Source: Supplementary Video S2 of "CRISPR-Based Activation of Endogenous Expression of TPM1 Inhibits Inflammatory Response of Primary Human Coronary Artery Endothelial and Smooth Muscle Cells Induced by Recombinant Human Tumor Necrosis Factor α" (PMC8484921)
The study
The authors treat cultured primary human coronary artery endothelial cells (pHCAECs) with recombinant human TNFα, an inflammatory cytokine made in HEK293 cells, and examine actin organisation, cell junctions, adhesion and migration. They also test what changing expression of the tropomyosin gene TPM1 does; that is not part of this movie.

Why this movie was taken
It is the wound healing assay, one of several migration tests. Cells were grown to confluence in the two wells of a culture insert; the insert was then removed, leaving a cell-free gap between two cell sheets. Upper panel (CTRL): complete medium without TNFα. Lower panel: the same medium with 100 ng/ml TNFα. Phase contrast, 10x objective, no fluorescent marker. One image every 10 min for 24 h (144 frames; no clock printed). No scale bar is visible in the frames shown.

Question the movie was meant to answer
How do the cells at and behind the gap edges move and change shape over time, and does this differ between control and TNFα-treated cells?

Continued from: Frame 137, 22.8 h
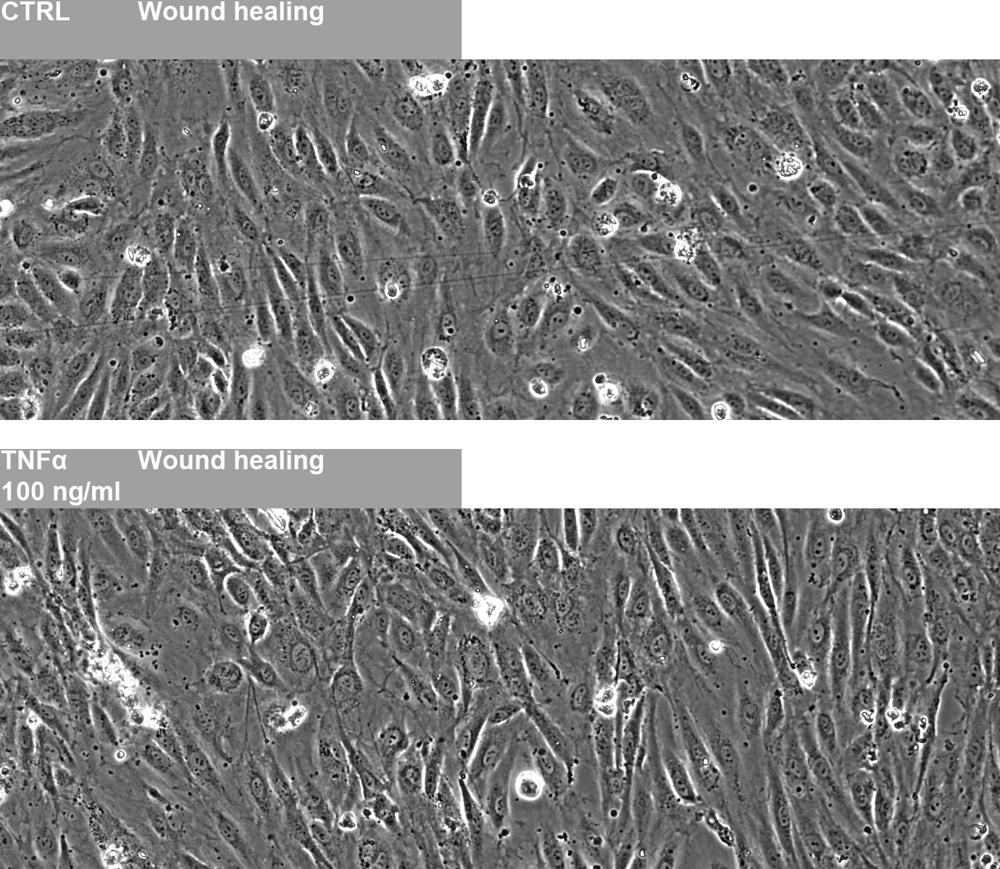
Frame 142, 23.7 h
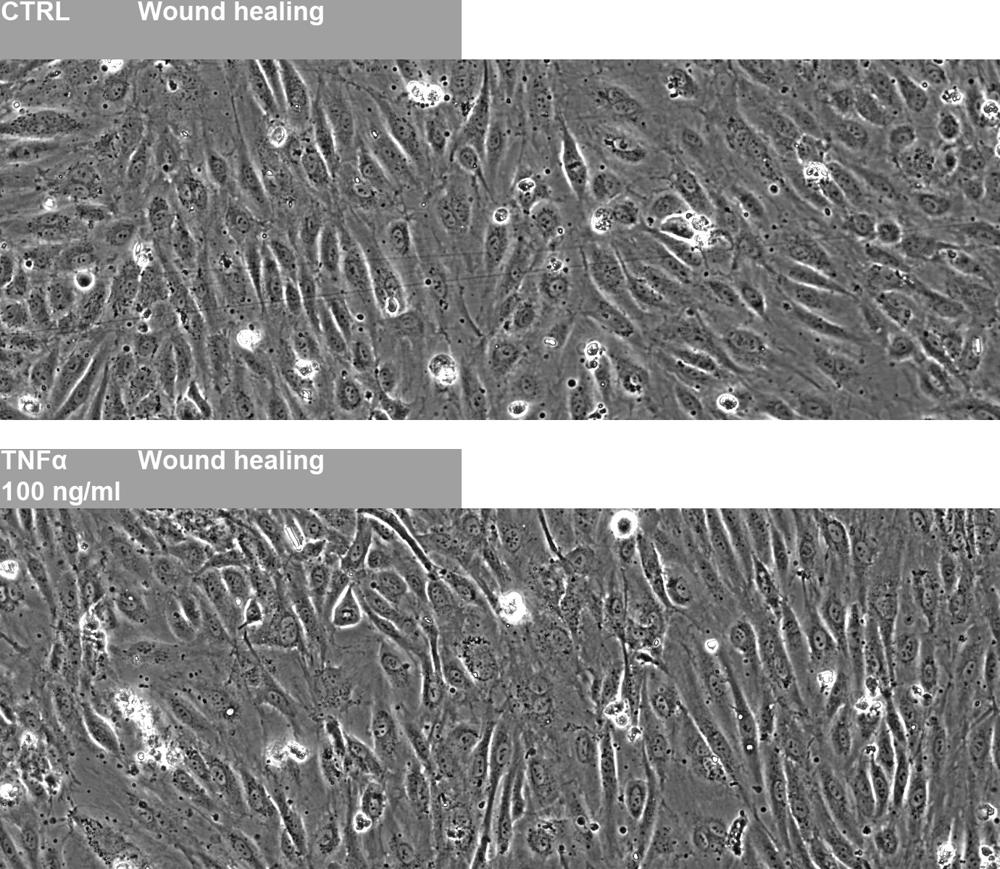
Both sheets end the movie closed and still dividing. The TNFα cell that rounded low at the seam is two joined bodies by 23.0 h and flattening by 23.2 h, confirming the mitosis I suspected. Farther left, another starts rounding at 23.0 h, is a smooth sphere by 23.2 h with a dark central bar, probably aligned chromosomes, at 23.3 h, and splits by 23.5 h. By 23.7 h its daughters have largely flattened, so rounding, division and regrip take about 40 minutes. A third TNFα cell has stayed round since 23.3 h, and a triangular neighbour draws in sharply at 23.7 h; contraction or early rounding is possible.

In control, a cell left of the seam rounds by 23.0 h but shows no daughters by 23.7 h, so its fate is open.

TNFα spindles remain most consistently parallel on the right, but control has spindles too. Overall, TNFα plausibly favours earlier individual advance and elongation without preventing closure or division; the narrower starting gap and single fields keep this tentative.

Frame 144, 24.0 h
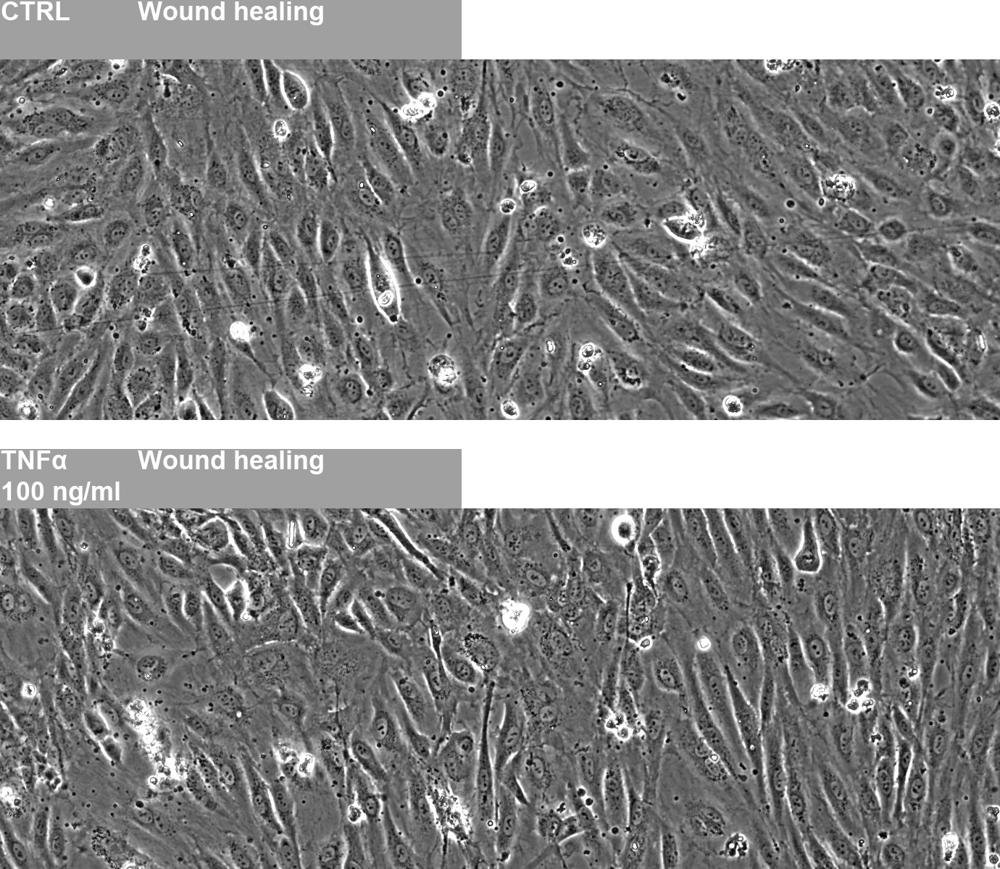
Both sheets are still dividing as the movie ends, and some cells divide without becoming fully round. In TNFα, a spindle in the left sheet, beside the long debris streak, keeps its tapered ends while a dark bar, probably aligned chromosomes, crosses its middle at 23.8 h; two bodies lie end to end by 24.0 h. Retained adhesions or crowding could limit its rounding. The triangular TNFα cell becomes a polygon with a dark centre at 23.8 h and is replaced by narrow bodies at 24.0 h, so its sharp contraction was probably mitotic. Another on the right draws into a bright-edged teardrop, while the cell round since 23.3 h has not split.

Control behaves similarly: a barred spindle at the upper seam gives way to two small bodies, probably daughters, and a long spindle lower down shortens and thickens, fate unresolved. The round cell on the left turns angular without daughters. Unrounded division therefore seems unspecific to TNFα, and neither sheet shows the gap reopening.

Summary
The endothelial sheet turned a free edge into directed migration, then settled back into a continuous, rearranging layer. Border cells pushed out lamellipodia, probably by actin assembly, and followers moved up behind them from about 1.5 h. TNFα borders were already ruffling at 0 h. By 4.4 h many of their cells pointed into the gap, and by 6.7 h some outran their neighbours. Cells from the two sides met at about 7.0-7.2 h, and the remaining openings filled by about 10.6 h. Control fronts stayed more even, with many bodies lying along the edge, although one border cell left its sheet and crossed the gap alone from about 7.2 h. Control began bridging at 10.6-11.7 h and showed no broad bare area by 13.8 h. Contact probably then limited forward protrusion, as in contact inhibition of locomotion, yet cells kept sliding, elongating and broadening. Probable divisions appeared in control from 8.9 h, before closure, and in TNFα from about 18.5 h; both sheets divided often in the last hours. One TNFα cell blebbed and probably died. Neither gap reopened. Junctions, actin and signalling were unlabelled, so their roles are inferred.

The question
The movie answers this partly. Cells at both edges spread and advanced, followers moved up, and both sheets rearranged after contact. TNFα border cells turned gapward earlier, stretched into longer spindles and advanced more individually (4.4-8.7 h), while control fronts were more even. Later, TNFα cells were more consistently parallel, mainly on the right (14.9 and 24.0 h), though control also formed leaders and spindles. TNFα closed first, but a lasting speed difference is not shown. Its gap started about a fifth narrower with lamellae already out (0 h), and it led mostly through the first two hours. From 1.5 to 4.5 h both gaps narrowed by similar amounts, and by 8.7 h control had covered about two thirds of its wider gap. Soft control focus until about 7 h blurs the early comparison, and single fields cannot attribute the differences to TNFα.

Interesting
Control cells divided during closure: one well behind the border (8.9-9.1 h) and one at the edge itself (10.1-10.4 h), then two more at 17.6-18.3 h. I found no TNFα division before 18.5 h, after which both sheets divided repeatedly. TNFα could delay cell-cycle entry, or one field could mislead; elongated dividing cells are also easy to miss. Confidence in the control divisions is high, in a TNFα delay low. FUCCI reporters or EdU across many fields, with and without a gap, and mitotic inhibition would test it and show whether closure needs division.

Some cells divided without full rounding, in TNFα (22.5-22.7 and 23.8-24.0 h) and control (17.6-17.8, 20.1-20.3 and 24.0 h). In other work, human endothelial cells on flat culture round fully whatever their interphase shape, while elongated cells in vivo, in 3D surroundings or with reduced contractility keep their shape through mitosis (PMC7619237). Crowding or retained adhesions here may have a similar effect. I am moderately confident; labelled chromosomes, actin and paxillin at different densities would test it, including whether daughters differ in size.

Very large, granular cells appear in the TNFα sheet (14.9 h). Senescence or polyploidy is possible, but a granular cell there divided at 19.1-19.8 h, so not all are arrested. Confidence is low; count them in both conditions and measure DNA content, p21 and β-galactosidase.

